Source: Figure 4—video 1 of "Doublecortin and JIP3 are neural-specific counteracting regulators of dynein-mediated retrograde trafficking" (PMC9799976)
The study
The authors ask how the microtubule-binding protein doublecortin (DCX) relates to the motor dynein and its adaptor JIP3, using live imaging of cultured mouse cortical neurons, biochemistry and purified proteins.

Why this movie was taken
It is one example from a set testing whether JIP3 level matters for transport of the neurotrophin receptor TrkB. The neuron is a Dcx-/y (DCX knockout) cortical neuron, cultured from newborn mouse and transfected with TrkB-RFP plus an shRNA against JIP3. Comparison neurons are in other movies. The view is a single greyscale panel, presumably the TrkB-RFP channel; bright spots would be TrkB-carrying vesicles. The paper analyses the proximal axon, within about 100 µm of the cell body, but no label marks the axon or the cell-body side. Methods give one capture per 3 s; TrkB runs were measured over 180 s. The file has 119 frames, about 60 distinct. No clock or scale bar is visible.

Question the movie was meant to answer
How do TrkB spots behave along the process in a DCX-lacking neuron given JIP3 shRNA: which move, which way, how far and how fast?

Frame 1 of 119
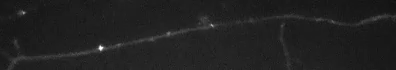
The neuron extends a thin process, presumably its proximal axon, in which motors haul vesicles carrying TrkB, the BDNF receptor, along microtubules. In axons generally, microtubule plus ends point away from the cell body, so kinesins carry cargo outward and dynein brings it back, including activated TrkB in signalling endosomes. JIP3 is an adaptor that can engage both kinesin-1 and dynein, while DCX binds the microtubule lattice and could influence which motors work on it. This neuron lacks DCX and received shRNA against JIP3, so the experiment asks how TrkB carriers move when both are missing or reduced; the frame itself cannot show how complete the knockdown is.

At the start, TrkB-RFP faintly fills the whole process, probably as receptor in the plasma membrane plus unresolved small carriers. Only a few compartments stand out: one very bright spot near the branched end, probably a large endosome or a cluster of vesicles, several dim ones, and a small elongated one at the base of a faint tuft, perhaps a small side protrusion (close-up). That spot could be a tubular carrier or two neighbouring vesicles. One still cannot separate moving from parked cargo, and with the cell body unidentified, neither direction can yet be called anterograde or retrograde.

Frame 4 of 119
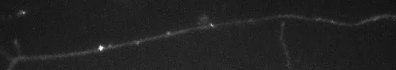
Motors are now carrying at least two of the dim TrkB compartments along the process, both toward the branched end. One moves in two successive steps, the second shorter. The other makes a similar first step, then halts just short of the very bright spot. The bright compartment, the dim one nearer the tuft and the elongated one at the tuft's base all stay put, so these are real cargo movements and not drift of the cell.

This DCX-lacking neuron given JIP3 shRNA therefore still supports directed TrkB transport. Residual JIP3 or other adaptors could recruit the motor. The slowing and stopping probably reflect motors detaching, opposing motors engaging or a local obstacle, perhaps the parked compartment itself. Shared direction suggests the same motor type drives both carriers, but whether that is dynein or kinesin depends on where the cell body lies.

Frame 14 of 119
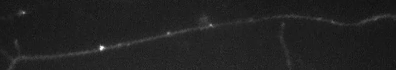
Opposing motors now appear to act on one TrkB carrier. The dim compartment beside the very bright one moves away from the branched end, returns, then moves away again in several successive steps, if it is the same vesicle throughout. The second carrier continues toward the branched end, slows sharply and stays almost still, becoming fainter. The two therefore end much closer together without visibly merging. The brightest compartment, the one nearer the tuft and the one at the tuft's base remain essentially parked, so the axon itself is not sliding.

The reversals revise the earlier single-motor inference: the halt beside the bright compartment was only a pause, and shared direction did not show that one motor type drove both carriers. Kinesin and dynein probably both ride on the reversing vesicle and alternate in control; switching between oppositely oriented microtubules is another possibility. Limited JIP3 could weaken motor coordination, but such reversals also occur in normal axons, so this neuron alone cannot show that.

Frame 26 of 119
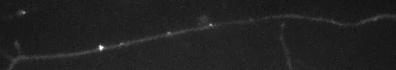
TrkB transport along this stretch has mostly stalled: over roughly 18 s, if each distinct image is one 3 s capture, no carrier makes a run like the earlier ones. The carrier that reversed wavers in place and blurs, then in the final image sharpens about one carrier width farther from the branched end. The other dim carrier stays faintly visible beside it, at the place where it had stopped. The two therefore remain separate, so the sharpening more likely reflects a short step by one carrier, perhaps combined with a return to focus, than overlap or fusion of the pair.

The middle compartment and the one at the tuft's base hold position. The brightest creeps very slightly toward the branched end, too little to call a motor-driven run.

Stalled vesicles may be tethered, have few engaged motors, or carry opposing motors in balance. Reduced JIP3 could favour such pauses by limiting motor recruitment or activation, but long pauses are also common in normal axons, so the comparison neurons must decide.

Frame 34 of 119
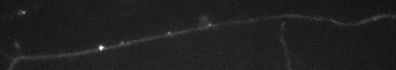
The TrkB carriers remain stalled, with no run in either direction over about another 12 s if each distinct image is one 3 s capture. The dim carrier beside the brightest compartment stays where it sharpened in the previous note, so that was not a momentary flicker. A still fainter swelling persists just farther from the branched end, exactly where the second early carrier stopped. It is therefore probably that carrier, parked about two carrier widths away, and the pair has not fused.

The brightest and middle compartments stay fixed. The one at the tuft's base shifts very slightly toward the branched end, then holds. This could be a brief motor pull, play on a tether or a shape change in an elongated carrier; it is not sustained transport.

Since these carriers moved or reversed earlier on the same stretch, the axon still has usable tracks. The pause therefore more likely reflects motor engagement, tethering or a local obstacle than a general loss of microtubules.

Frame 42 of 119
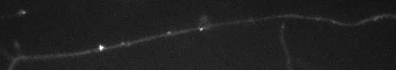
A motor has now pulled the TrkB compartment at the tuft's base out of its long pause and toward the branched end. It holds still for most of the interval, slightly elongated along the axon at times, edges forward, then makes a clear step between the last two images, probably one 3 s capture. No comparable spot stays behind, so the whole carrier seems to have left and not a budded piece. The other main compartments hold position, which rules out axon sliding.

This carrier was therefore parked but still transport-competent, perhaps released from a tether or from a balance of opposing motors; residual JIP3 or another adaptor could supply the motor. It also becomes brighter and more compact and shifts from one edge of the axon to the other, consistent with moving into focus or onto another microtubule; more TrkB need not have been added. One step cannot give a reliable speed or run length.

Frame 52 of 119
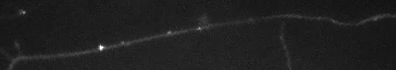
Motors, or slack in a tether, are shifting two TrkB carriers back and forth over short distances without launching a long run. After its step, the carrier at the tuft's base only creeps toward the branched end, then slips back slightly in the last image. It did not escape into sustained transport, and it dims, perhaps by leaving focus.

The dim carrier beside the brightest compartment behaves similarly. It creeps toward the branched end over about 9 s, if each distinct image is one 3 s capture, hesitates, then returns almost to its start within one capture. The middle compartment is essentially fixed and the brightest only wavers, so axon sliding cannot explain this.

Slow advance followed by quick return would fit a motor pulling against a tether or opposing motors and then letting go; a brief opposing-motor run is equally possible. Both carriers can therefore still engage force-producing machinery but gain little net distance. Weakened motor coordination after JIP3 reduction is one possible cause, which this neuron alone cannot establish.

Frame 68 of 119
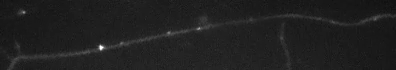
The TrkB carriers remain confined, with no long run in either direction over about another 24 s if each distinct image is one 3 s capture. The dim carrier beside the brightest compartment smears into the axonal background, its signal shifting toward the branched end by about one carrier width within a single capture. It then resharpens gradually, slipping back once, and finishes almost where it began about 18 s later, so a motor-driven excursion and return gained it almost nothing. The second carrier stays faintly visible at its own parking place throughout, so the two did not simply merge or trade places. Movement in depth could look similar, because the position is poorly defined while the carrier is blurred.

If it did travel, the order was quick advance and slower return, the reverse of last time. That weakens simple elastic recoil from a tether and better fits opposing motors or loose, confined motion.

The carrier at the tuft's base creeps very slightly toward the branched end and elongates, while the brightest and middle compartments stay parked. Poor motor engagement after JIP3 reduction could contribute, but confinement like this also occurs in normal axons.

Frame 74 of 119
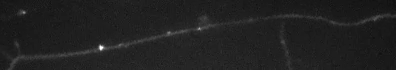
A weak or intermittent pull is moving the dim TrkB carrier beside the brightest compartment slowly toward the branched end. Over about 9 s, if each distinct image is one 3 s capture, it edges the same way, covering less than half its own width in total as it dims and stretches along the axon. The brightest and middle compartments stay fixed, so the axon is not sliding. This slow drift is unlike the discrete steps seen early on. Probably few motors are engaged, or opposing motors nearly cancel; a change of shape or a tilt out of focus could look similar.

The fainter swelling just farther from the branched end is still close to where it has stayed since the early runs ended, which supports a second, parked carrier over a fused pair. It does not share a clear drift with its neighbour, so the pull seems local to one vesicle. The carrier at the tuft's base becomes compact again with almost no net movement, so its earlier elongation did not lead to a run or visible splitting. Confinement therefore persists, without showing that JIP3 loss causes it.

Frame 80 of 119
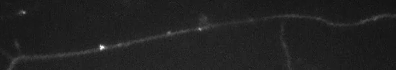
The dim TrkB carrier beside the brightest compartment pauses, then resumes its slow drift toward the branched end, still under a weak or intermittent pull. Over about 9 s, if each distinct image is one 3 s capture, it gains about a third of its own width. It becomes rounder and settles from the edge of the axon toward its middle, perhaps shifting onto another track or into another focal depth.

The brightest compartment changes from a compact wedge to a notched shape in the last two images, and its centre shifts very slightly away from the branched end. It showed the same notch earlier and lost it again, and the notch is narrower than the blur of a single carrier. Several vesicles jostling in a cluster could produce it, but so could a small focus change in one large endosome, so its internal structure cannot be read from this. No piece visibly leaves.

The middle compartment stays fixed, so the axon is not sliding, and the carrier at the tuft's base barely moves. TrkB cargo still feels force here but makes no long run, and the JIP3 contribution remains untested.

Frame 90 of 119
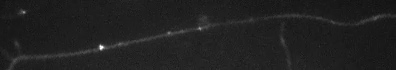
Opposing forces keep the dim TrkB carrier beside the brightest compartment confined, and its slow drift toward the branched end has stopped. Over about 15 s, if each distinct image is one 3 s capture, its signal smears toward the branched end, resharpens slightly farther from that end than where it began, smears back and finishes almost at its start. Its faint neighbour stays at or near its parking place, though it is barely visible by the end, so these shifts more likely belong to one confined carrier than to two trading places. Changes in depth could still add to them, so a speed taken here would mean little.

The brightest compartment loses its notch, becomes a compact wedge, then partly regains its lobes, without leaving its place. This back-and-forth fits a tethered cluster jostling or small focus changes.

The middle and tuft-base compartments stay parked. In the separate faint process nearby, a spot becomes clearer and shifts by one to two carrier widths, back and forth with a slight net gain toward the tip nearest the axon, so a carrier there is probably moving too. JIP3's contribution remains undetermined.

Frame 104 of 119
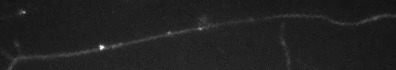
A motor has probably restarted the second TrkB carrier, which had been parked for more than two minutes beside the dim one. For about the first 12 s, if each distinct image is one 3 s capture, the dim carrier sharpens and shifts slightly away from the branched end while its neighbour is faintly visible behind it. The neighbour's place then empties in one capture, just as the dim signal brightens and grows a tail toward the branched end on the opposite edge of the axon. Over the next two captures the tail lengthens and resolves into a separate spot about a third of the way to the brightest compartment, while the other spot stays nearly where it was.

The simplest reading is one vesicle running past another on a different track, at a fairly steady two carrier widths per capture. The dim carrier could instead have left as its neighbour took its place; fission of one endosome fits less well, because two spots were already present.

Farther along, beyond the tuft, another long-parked spot steps away from the branched end by two to three carrier widths over about 9 s and halts. Transport in both directions therefore persists despite the long confinement. The brightest, middle and tuft-base compartments stay parked.

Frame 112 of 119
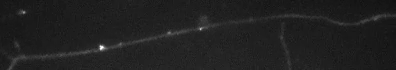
A motor has probably carried the departing TrkB vesicle the rest of the way to the brightest compartment. Within one capture (about 3 s, if each distinct image is one) its intermediate spot disappears and a shoulder appears on the near side of that compartment, then weakens. This fits arrival followed by overlap or docking, but loss of focus could also explain the disappearance, and fusion cannot be shown. The early carrier halted near the same place, so an obstacle or anchoring site there is plausible.

The carrier left behind creeps toward the branched end over the next two captures, stretching obliquely across the axon, then returns to about its starting place in one. With its partner apparently gone, this favours true reversal of a single carrier, under opposing motors or a tether, over two vesicles trading places. The brightest compartment shifts minutely and loses, then regains, its notch, while the middle and tuft-base carriers stay essentially parked. Transport remains possible but brief, and JIP3's contribution stays undetermined.

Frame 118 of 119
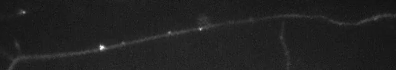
Opposing motors probably still act on the dim TrkB carrier left beside the brightest compartment. It first slips slightly toward the branched end as it dims, then reverses. Over the next two captures (about 6 s at one per 3 s) it moves away from that end, first by a larger step and then a smaller one, sharpening and finishing about its own width beyond where it began. Two successive shifts the same way favour a weak, brief pull over jitter, although release into a loose tether could look similar.

The partner does not reappear between them, which fits its remaining at the brightest compartment, or out of focus. The brightest, middle and tuft-base compartments stay parked, so the axon is not sliding.

In this neuron, TrkB carriers thus mostly pause, with occasional short runs and reversals. The cell body remains unidentified, so neither direction can be assigned to dynein or kinesin, and only the comparison neurons can show what JIP3 reduction contributes.

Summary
In axons, kinesin and dynein move vesicles in opposite directions along microtubules, and adaptors such as JIP3 help couple them to cargo. This DCX-lacking neuron, given JIP3 shRNA, still moved TrkB carriers, but mostly they paused. Times assume 60 distinct captures at 3 s each.

In the first 20 s or so, two dim carriers ran toward the branched end. One stopped just short of the brightest compartment and then apparently reversed; the other stopped close behind it and stayed parked, very faint, for more than two minutes. From about 20 to 60 s, carriers mostly stalled. At about 60 s, the carrier at the tuft's base made a clear step toward the branched end, then parked again a short distance away. The dim carrier beside the brightest compartment kept shifting back and forth by about its own width. At about 150–160 s the parked second carrier probably resumed its run, passed the first and apparently reached the brightest compartment. At nearly the same time, a spot beyond the tuft stepped away from the branched end. The brightest and middle compartments barely moved throughout, so the axon itself was not sliding.

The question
The movie answers this partly. Four carriers made short runs or steps. Toward the branched end went the two dim ones (frames 1–14), the tuft-base carrier (step by frame 42) and the spot leaving the dim pair (frames 98–107), probably the second dim carrier again. Away from it went the reversing dim carrier (frames 8–14) and the spot beyond the tuft (frames 96–103). The longest run covered about a third of the distance between the brightest and middle compartments in about 12 s, roughly two carrier widths per capture, and the late run was nearly as long and as fast. Smaller apparent reversals (frames 52, 90 and 118) may include focus changes. Without a scale bar, I cannot give distance or speed in microns, and with the cell body unidentified, anterograde and retrograde cannot be assigned.

In the paper's example of a DCX-lacking neuron without this shRNA, over the same number of captures, some carriers crossed about half of the imaged axon; in its wild-type example one crossed about a third. Here no run exceeded about a fifteenth. That fits less motile TrkB after JIP3 reduction, as expected if JIP3 bridges TrkB to kinesin-1 (PMC5550851) and can also activate dynein (PMC13499124). Single neurons of unknown relative magnification cannot establish it, and parked spots occur in the comparison neurons too.

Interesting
1. An early carrier halted beside the brightest compartment, and a later one apparently arrived there (frames 4, 112). This may be an anchoring site, a presynaptic site or a microtubule gap. TrkB carriers stop at presynaptic boutons in hippocampal neurons (PMC6884526), and microtubules are disorganised at lysosome-filled swellings in human neurons depleted of JIP3 (PMC8748971). I am moderately sure of the repeated stopping, not of its cause. Co-imaging synaptic markers, lysosomes and microtubules would test it.

2. A carrier parked for more than two minutes probably restarted in the same direction and passed its neighbour on the other edge of the axon (frames 98–107). Its parking place emptied just as the neighbouring signal split, which favours two vesicles over fission; confidence is fairly high for two carriers, moderate for which one left. Faster two-colour imaging of TrkB and microtubules could show whether they use separate tracks.

3. The tuft-base carrier left after about a minute and parked again nearby (frames 42–118). The move is clear; a link to the tuft, if that is a side protrusion, is speculative. The tuft could retain cargo through local actin or signalling. Many tufts could be scored for pausing, with actin labelled and then locally disrupted.

